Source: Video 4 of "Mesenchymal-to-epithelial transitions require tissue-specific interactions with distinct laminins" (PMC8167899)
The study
The authors use the embryonic midgut of Drosophila melanogaster to study how migrating mesenchymal cells become an epithelium, and test the roles of a transcription factor, neighbouring tissue, extracellular matrix, secretion and integrins.

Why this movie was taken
It is an example of the live recordings used to track migrating posterior midgut (PMG) cells, here in a zygotic sar1 mutant embryo. Sar1 belongs to the CopII pathway, which carries proteins from the ER to the Golgi; some maternal product remains in such mutants. Grey/white signal is StingerGFP, marking PMG cell nuclei. The authors separate two cell types by nuclear diameter: principal midgut epithelial cells (under 3.5 µm) and interstitial cell precursors (over 5.5 µm). Single panel, one z-slice, multiphoton imaging at 25°C. The movie begins at the initiation of germband retraction; one frame every 2 min; 11 frames in this file. No clock, scale bar or orientation label is visible in the frames supplied.

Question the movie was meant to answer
How do the posterior midgut nuclei move over time in a sar1 mutant, in speed, direction and coordination with their neighbours?

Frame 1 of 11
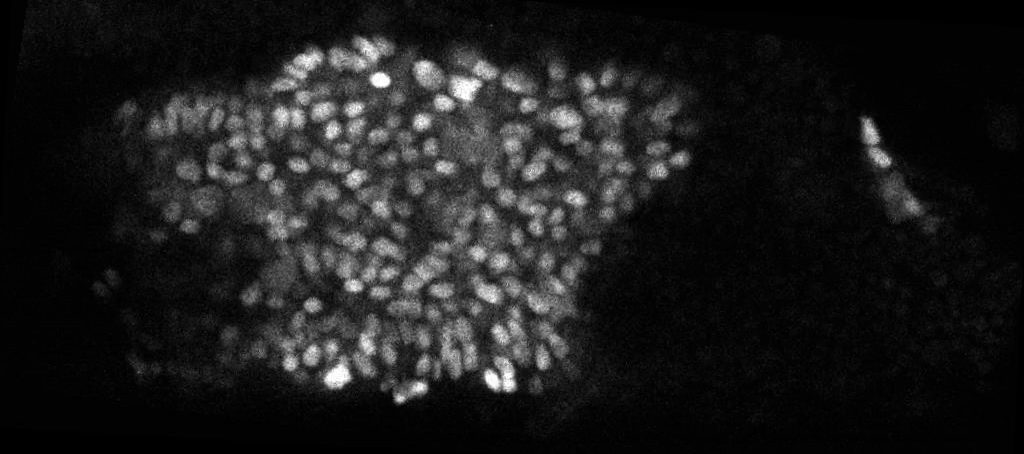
The posterior midgut primordium is a mass of densely packed cells, its nuclei little more than one nuclear diameter apart, not yet built into a gut tube. StingerGFP labels only nuclei, so each spot tracks a cell's position but not its protrusions or contacts. In wild-type embryos the midgut cells lose their epithelial organisation after invagination. Principal midgut epithelial cells then migrate on the visceral mesoderm and begin to re-epithelialise shortly before and during germband retraction, with interstitial precursors attached to their inner, apical face and carried along [PMC9281564]. Meanwhile germband retraction moves the surrounding tissues, so a nucleus's path can combine active crawling with passive transport.

Sar1 starts CopII-dependent export from the ER, which supplies integrins and matrix proteins such as laminin. Its loss should therefore weaken grip and guidance, although maternal Sar1 may delay or soften the defect.

Here the mutant has still assembled a large, coherent mass. Nuclei along parts of both margins are elongated and aligned side by side, whereas interior nuclei are more mixed in orientation. That is probably the normal layout: principal cells are columnar where they face the mesoderm even while migrating [PMC4557277]. One end tapers and could be a migrating front, but a single frame cannot show direction. A few larger, fainter profiles inside are probably interstitial precursors, unmeasurable without a scale. The small separate cluster has uncertain identity.

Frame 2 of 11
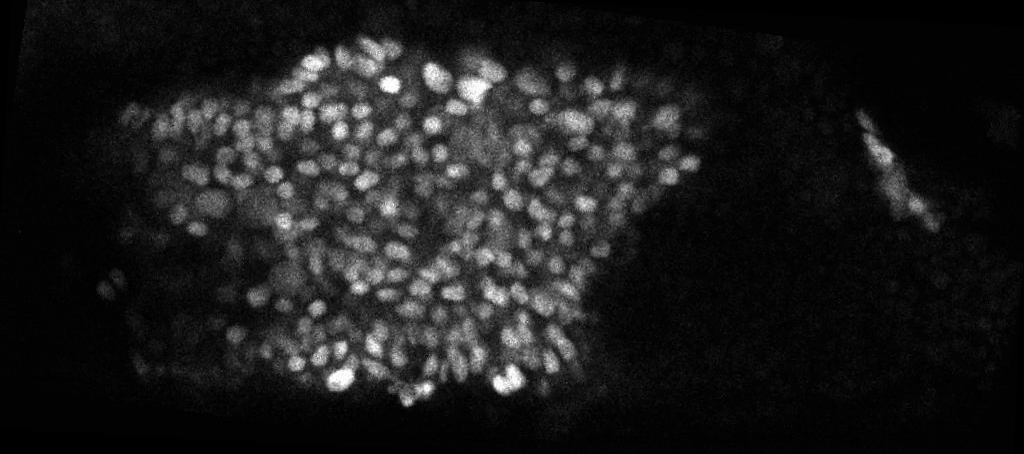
The posterior midgut cells are moving as a collective. In two minutes most nuclei in the upper and central mass shift the same way, toward the tapered end, by roughly half a small nucleus's length. Neighbours largely keep their order: the very bright nucleus, the large one near it and the small ones around them travel as a set. The tapered end advances by a similar amount, which supports reading it as the leading side.

Nuclei at the rear and lower margin cover only a third to two-fifths of a length, so the mass may be stretching and turning slightly. The faint, unlabelled tissue just ahead of the lower front moves nearly as far as the midgut nuclei, while that beside the separate cluster moves less than half as far. Uniform drift of the embryo therefore cannot explain the pattern, but neither is the mass crawling over a stationary background: part of its motion is probably transport shared with the retracting germband. The separate cluster hardly advances and becomes more drawn out.

Sar1 loss has not abolished early coordinated movement, possibly because maternal Sar1 persists. The large pale nucleus now sharper near the trailing side probably entered the optical slice.

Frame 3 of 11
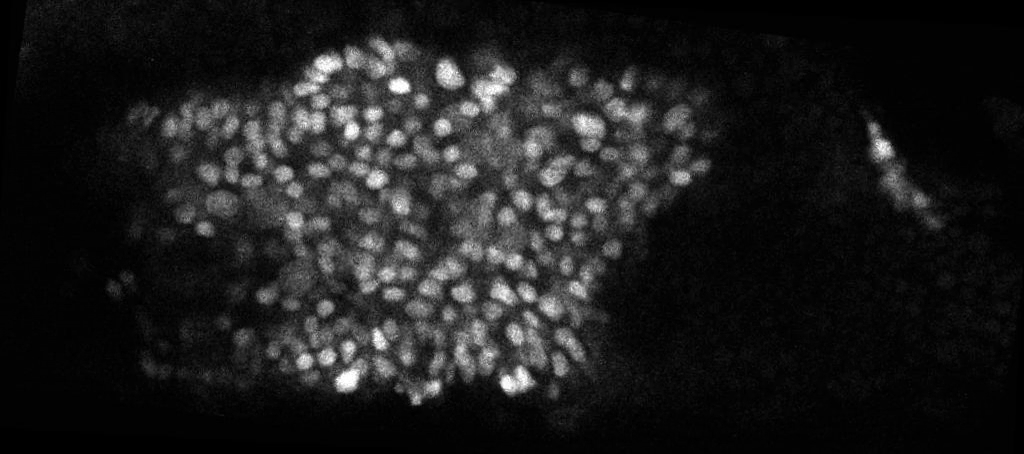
The posterior midgut cells keep advancing together toward the tapered end, a little faster than before. Nuclei near the tip and upper side move a little under two-thirds of a small nucleus's length, those in the middle and rear about half, and those along the lower margin about two-fifths. If those are principal epithelial nuclei under 3.5 µm, the front moves at very roughly 1 µm/min. The very bright nucleus, its large neighbour and the small nuclei around them keep their order, so neighbour exchange is minimal here.

The front-to-rear and upper-to-lower differences seen in the first interval therefore persist, and slight stretching or turning of the mass remains the best reading. Large and small nuclei travelling at similar rates fits interstitial precursors being carried along with the epithelial cells, but transport by the retracting germband would look the same. Some of the extra pace is indeed shared: the unlabelled tissue far ahead of the mass also moves forward, by more than a third of a nucleus's length.

The separate cluster moves little in that direction, so it does not simply follow the tissue beside it. The bright wedge beside the large nucleus breaks into several lobes, probably overlapping nuclei shifting in depth; division is not demonstrated.

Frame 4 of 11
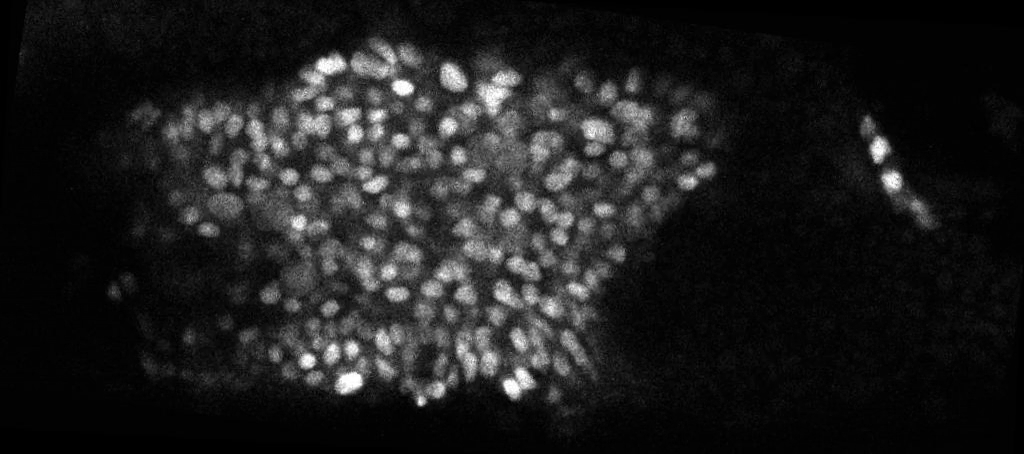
The posterior midgut cells still advance toward the tapered end, but they have slowed. Most nuclei near the tip shift by a quarter to two-fifths of a small nucleus's length, whereas those in the middle, at the rear and along the lower margin cover only a tenth to a fifth. The slowing is probably not a change in the cells' grip: the unlabelled tissue far ahead of the mass, which had been moving forward, stops or slips slightly back in the same two minutes. The embryo or its tissues as a whole seem to have paused, and relative to that distant tissue the midgut cells still gain ground.

The lag of the rear and lower margin behind the tip is a difference within the mass and continues from the earlier intervals, so slight stretching remains likely. Uneven grip on the visceral mesoderm or uneven germband pulling could explain it; nuclei alone cannot assign it to sar1 loss.

The large bright nucleus near the front moves farther than the small one touching it, yet they remain neighbours, so there is slight slippage without clear rearrangement. Along the lower leading side, elongated nuclei stay aligned in parallel, and the nucleus-free gap behind them, already present earlier, is clearer. The separate cluster stays roughly in place and now resolves into a single file of nuclei.

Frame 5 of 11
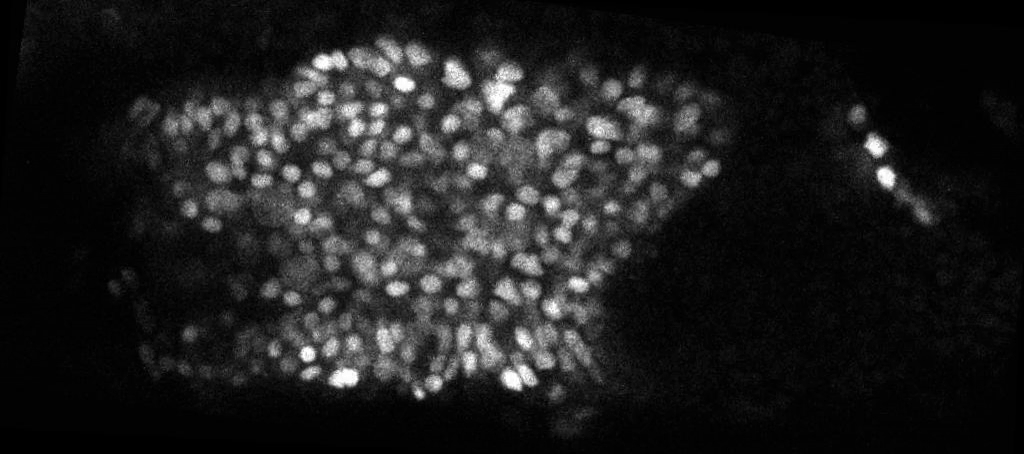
The forward advance of the posterior midgut cells continues mainly near the tapered tip, where nuclei move about a quarter to a third of a small nucleus's length. Those in the middle barely progress, the rear stands still, and some at the lower margin slip slightly backward. The difference between front and rear therefore widens, and slight stretching of the mass looks more credible.

The whole mass also shifts sideways by about a quarter of a nucleus's length, away from the lower margin. Unlabelled tissue far ahead of the mass makes the same sideways step and likewise hardly moves forward. The sideways motion is therefore movement of the embryo or its tissues, and the near-stall at the rear need not mean that those midgut cells have lost grip. What remains specific to the mass is its own lengthening, which could come from better traction at the front or from uneven pull by the germband.

Neighbours largely keep their order, and the nucleus-free gap among the aligned nuclei persists, so it is not a one-frame focal flicker. The separate file edges toward the mass, and its end nucleus stands apart from the others.

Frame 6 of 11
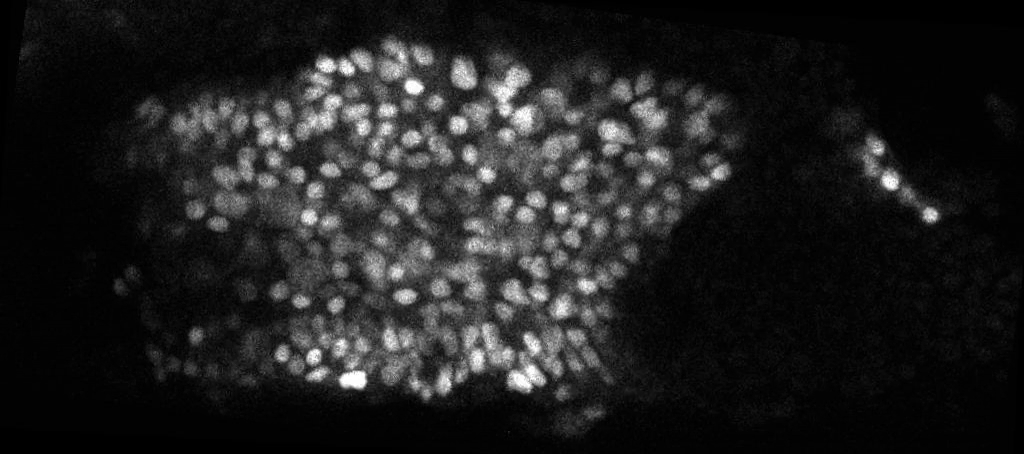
The posterior midgut cells have resumed moving as a collective, with the rear and lower margin rejoining the advance. Nuclei near the tip move about half to three-fifths of a small nucleus's length, and trailing and lower-margin nuclei about a third to just under half. The stall at the rear was therefore temporary; a modest front-to-rear gradient remains.

The unlabelled tissue far ahead of the mass speeds up in step with the midgut, and both shift slightly back toward the lower margin, partly reversing the earlier sideways step. Such shared surges and sideways swings are probably movements of the embryo or of the retracting germband, on which a steadier advance of the midgut cells is superimposed.

Large and small nuclei still travel together: the large front nucleus and the small one touching it move almost equally in this interval. Neighbour order therefore holds in this sar1 mutant, through adhesion or shared transport. The bright wedge opens into separate nuclei, including a small one, which fits overlap or focal change better than proven division.

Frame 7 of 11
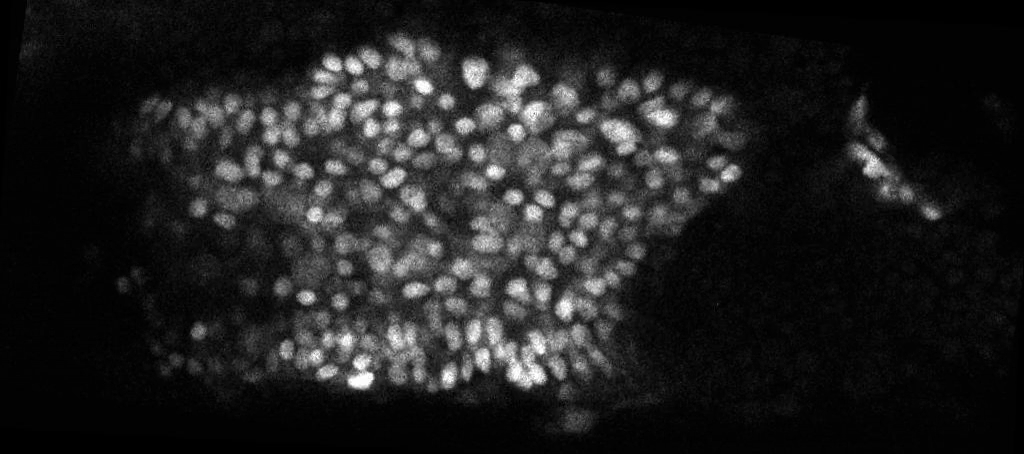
The posterior midgut cells keep advancing as a cohesive group, again fastest in the front half. Nuclei near the tip and along the upper front move about two-fifths to half of a small nucleus's length, many trailing nuclei a fifth to two-fifths, and those along the lower margin a sixth to a third. The mass therefore lags along its lower side as well as at its rear, so it is probably lengthening and turning slightly. Faster crawling at the front and uneven germband transport would look alike.

Most interior small nuclei keep their arrangement. The exception is the small nucleus touching the large front one: it now moves clearly farther and slides toward the leading side of its neighbour. This is local slippage, or overlap changing with depth, without a demonstrated neighbour exchange.

Large pale nuclei become clearer in the interior, nearly twice the width of their small neighbours, which fits interstitial precursors among epithelial cells, revealed by a slight focal shift. The separate file shows more nuclei and extends at its upper end, probably partly for the same reason. Collective movement in this sar1 mutant still shows no breakdown.

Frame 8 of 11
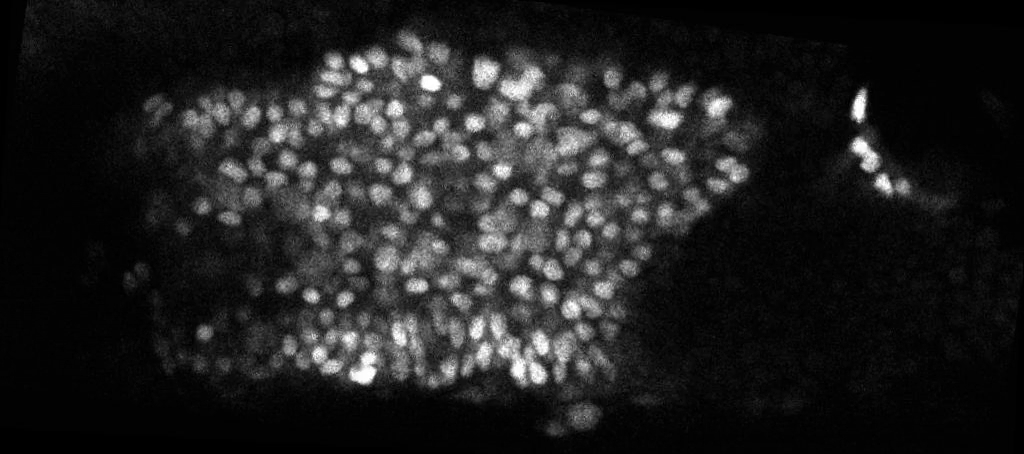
The posterior midgut cells keep advancing together but slower, with the lag across the mass and from front to back both continuing. Nuclei near the tip and upper edge move about a third of a small nucleus's length, those in the middle and rear a little less, and those at the lower margin only a tenth to a sixth. The unlabelled tissue far ahead slows too, so the drop in overall pace is probably shared movement rather than failing traction. The lower-margin lag is internal to the mass. That margin holds the parallel, elongated nuclei, so those cells may be more firmly attached to what they face; slow turning of the whole mass, or uneven pull from the retracting germband, could equally produce it.

Neighbour order survives: small interior groups keep their pattern. The small nucleus beside the large front one again moves farther and now lies on its leading side, so their slippage continues. Several large nuclei change outline, and another bright one appears near the tip, probably through depth shifts that make size-based identity unreliable in one slice.

Just outside the lower margin, a large round nucleus with a smaller companion sharpens, probably entering the slice, since a diffuse profile was already there. The separate file loses its lower-end nucleus and its upper one stands apart, which may likewise be movement through the slice.

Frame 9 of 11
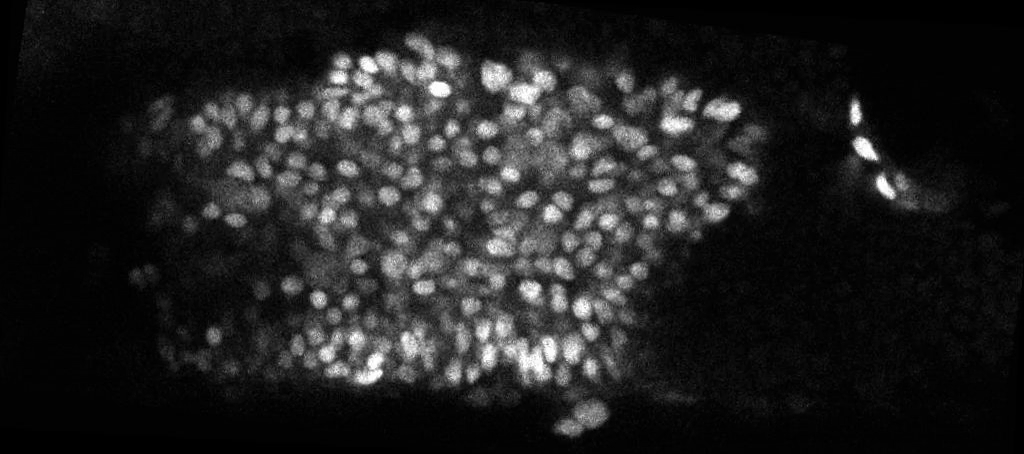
The posterior midgut cells pick up pace again as a group. Nuclei near the tip move a little over half a small nucleus's length and those along the upper side about half, while the rear and lower margin cover roughly a third to two-fifths. All parts speed up together, and so does the unlabelled tissue far ahead, so the change of pace is again probably movement of the embryo or germband rather than recovered grip. The lower margin moves faster than before but still trails the upper side, so its lag has not gone. The cells also step slightly toward the lower margin, a sideways movement that the distant tissue shares.

Local groups keep their pattern, including an interior trio that travels together, so cells still advance without clear neighbour exchange. Active crawling and transport by the retracting germband remain inseparable for any one nucleus.

Toward the front, what looked like a clumped profile now reads as one large oval nucleus, a plausible interstitial precursor, with its small companion still just ahead. A nucleus near the tip appears more elongated, though tilt or depth could explain it. The separate file, by contrast, makes little net progress.

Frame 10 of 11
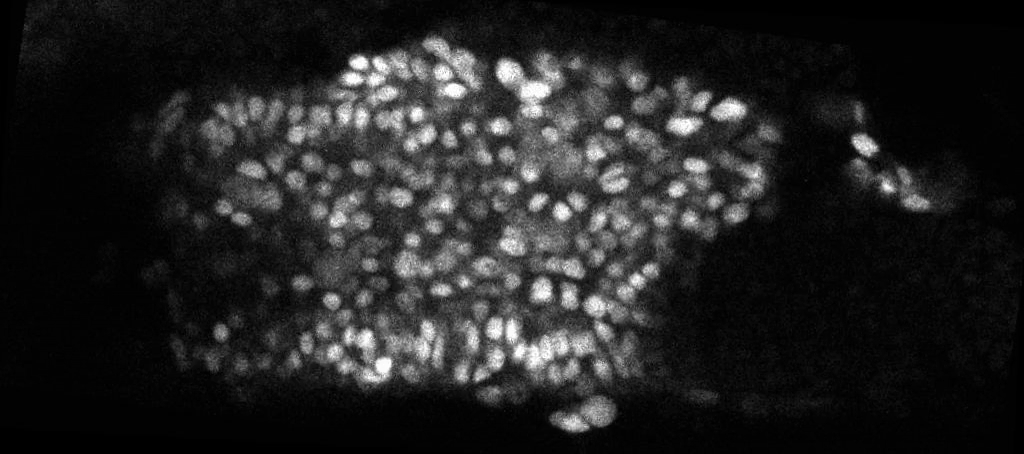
The posterior midgut cells make their fastest advance so far. Many nuclei in the upper mass move about two-thirds to four-fifths of a small nucleus's length, those at the rear a little over half to two-thirds, and those along the lower margin about half. The rear keeps up, which argues against a lasting loss of grip in this sar1 mutant. The unlabelled tissue far ahead also makes one of its largest forward steps, so part of the surge is shared transport or embryo movement.

Local slippage is clearer. Two small interior nuclei move about a full length together, closing on a neighbour ahead that moves less, and two large bright nuclei near the front lag behind small tip nuclei. Uniform transport by the retracting germband cannot produce such local differences, so some cell crawling or yielding contacts probably contribute, although small depth shifts add error. No clear neighbour exchange follows.

The upper-margin nuclei toward the rear stand out as an elongated, side-by-side row, like those below. Such rows fit columnar principal cells facing the visceral mesoderm, though focus affects how clearly they show. The separate file again makes little net progress, its upper nucleus fading, probably out of the slice.

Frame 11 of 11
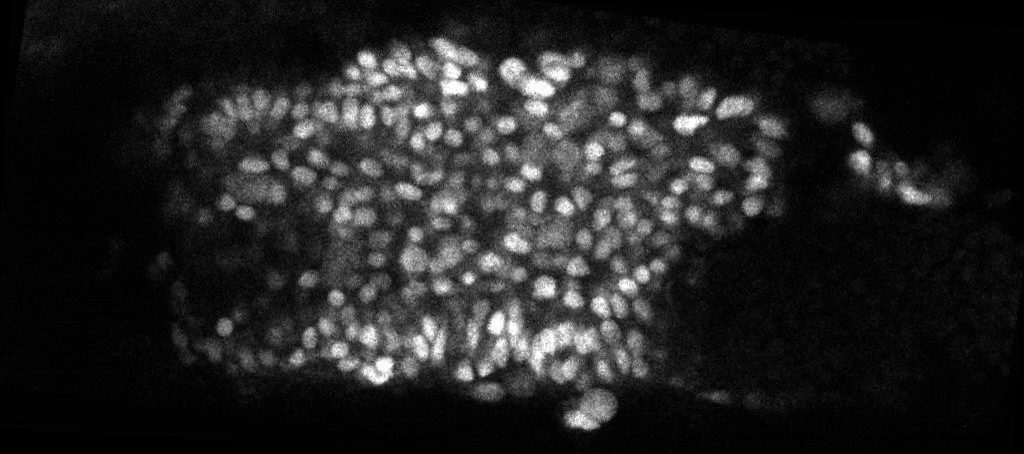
The posterior midgut cells still advance toward the tapered end, but more slowly and unevenly. Most nuclei in the upper middle and near the tip move about a fifth to a third of a small nucleus's length, those farther back about a fifth, and the lower margin almost stalls. In the front interior, a pair of stacked nuclei moves about half a length while the rear member of a small trio nearby makes almost no headway. Slippage therefore continues without clear neighbour exchange.

Much of the mass also steps away from the lower margin. Unlabelled tissue far ahead makes the same sideways step and stops moving forward, so both the step and the slowing are largely movement of the embryo or its tissues. Relative to that distant tissue, the midgut nuclei have gained about as much as in their better intervals. Elongated nuclei remain side by side along the lower leading side, as expected of columnar cells facing the mesoderm.

Across the movie, these sar1 mutant cells keep their direction and local order, and most of the fluctuation in their pace is shared with surrounding tissue. Residual maternal Sar1 may support this coordination; the movie itself contains no control.

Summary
Posterior midgut cells migrate on the visceral mesoderm before and while they rebuild an epithelium. In other embryos, integrin and laminin support this movement, with interstitial precursors carried on the inner face of the principal cells [PMC9281564], while germband retraction also carries tissue. Sar1-dependent export supplies adhesion and matrix proteins, with maternal Sar1 probably supporting early stages.

In this sar1 mutant, the mass advances toward its tapered end throughout the 20 minutes. Pace rises and falls: quick at 0-4 min, slow at 4-8 min, faster at 8-12 min, slower at 12-14 min, fastest at 16-18 min and slow again at 18-20 min. Unlabelled tissue far ahead of the mass speeds up, slows and steps sideways in step with it, so these fluctuations are mostly movement of the embryo or its tissues, not changing grip. Relative to that tissue the midgut gains ground more steadily. Within the mass, the rear moves less than the tip and the lower margin less than the upper side in nearly every interval, so the mass lengthens by about 5% and turns by a few degrees. Overall, nuclei near the tip cover a little over four small-nucleus lengths, trailing nuclei a little over three and lower-margin nuclei about two and a half. Large and small nuclei travel together, neighbours largely keep their order, and no epithelial tube forms.

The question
The movie answers this partly. Direction is clear: from frame 1 to 11 nearly all nuclei in the mass move toward the tapered end, with small sideways steps that distant tissue shares (frames 5, 6, 9 and 11). Coordination is strong, with local slippage (frames 4, 7, 8, 10 and 11) but no demonstrated neighbour exchange. Speed is approximate: if a small nucleus is 3.5 µm across, nuclei near the tip average about 0.9 µm/min, the rear 0.7 and the lower margin 0.5. Part of this is transport, because unlabelled tissue just ahead of the lower front moves nearly as far as the midgut nuclei there.

In the study's wild-type example, over the same 20 minutes, the front quarter of nuclei advances about 7.5 nuclear diameters and the rear quarter about 3, against about 4.7 and 3.7 here. The mutant front is therefore slower in this comparison and the mass moves more as a block. This is one embryo of each, in one slice and without a scale, so it suggests a Sar1 effect but does not prove one. Wild-type cells were measured at 1.7 µm/min in earlier work [PMC4557277].

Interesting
1. Nuclei along the margins, best seen on the lower leading side, stay elongated and parallel (frames 1, 4, 6 and 11). Principal cells are columnar where they face the mesoderm even during migration [PMC4557277], so the row probably shows that this layout survives in the mutant rather than newly starting polarity. Why the lower row advances less is unknown. Alignment: fairly sure; cause: speculative. Test with membrane, integrin and polarity markers alongside labelled visceral mesoderm, in control and mutant.

2. A large pale nucleus with a companion lies outside the lower margin. It is a diffuse profile early on, sharpens from frame 6 and is distinct in frames 8 to 11, travelling forward with the margin. It is probably coming into the slice rather than leaving the mass, and could be a displaced interstitial precursor or an unrelated labelled cell. Identity: low confidence. Test with z-stacks, photoconversion and cell-type markers.

3. The separate file makes almost no net progress, although unlabelled tissue beside it moves forward by one and a half to two nucleus lengths, while its nuclei change from a line to a curve and then a clump (frames 4, 9 and 11). The advancing mass narrows the gap. It may belong to a different tissue, deformed by its surroundings. Low net movement: fairly sure; identity: unknown. Test with lineage tracing and 3D tracking.

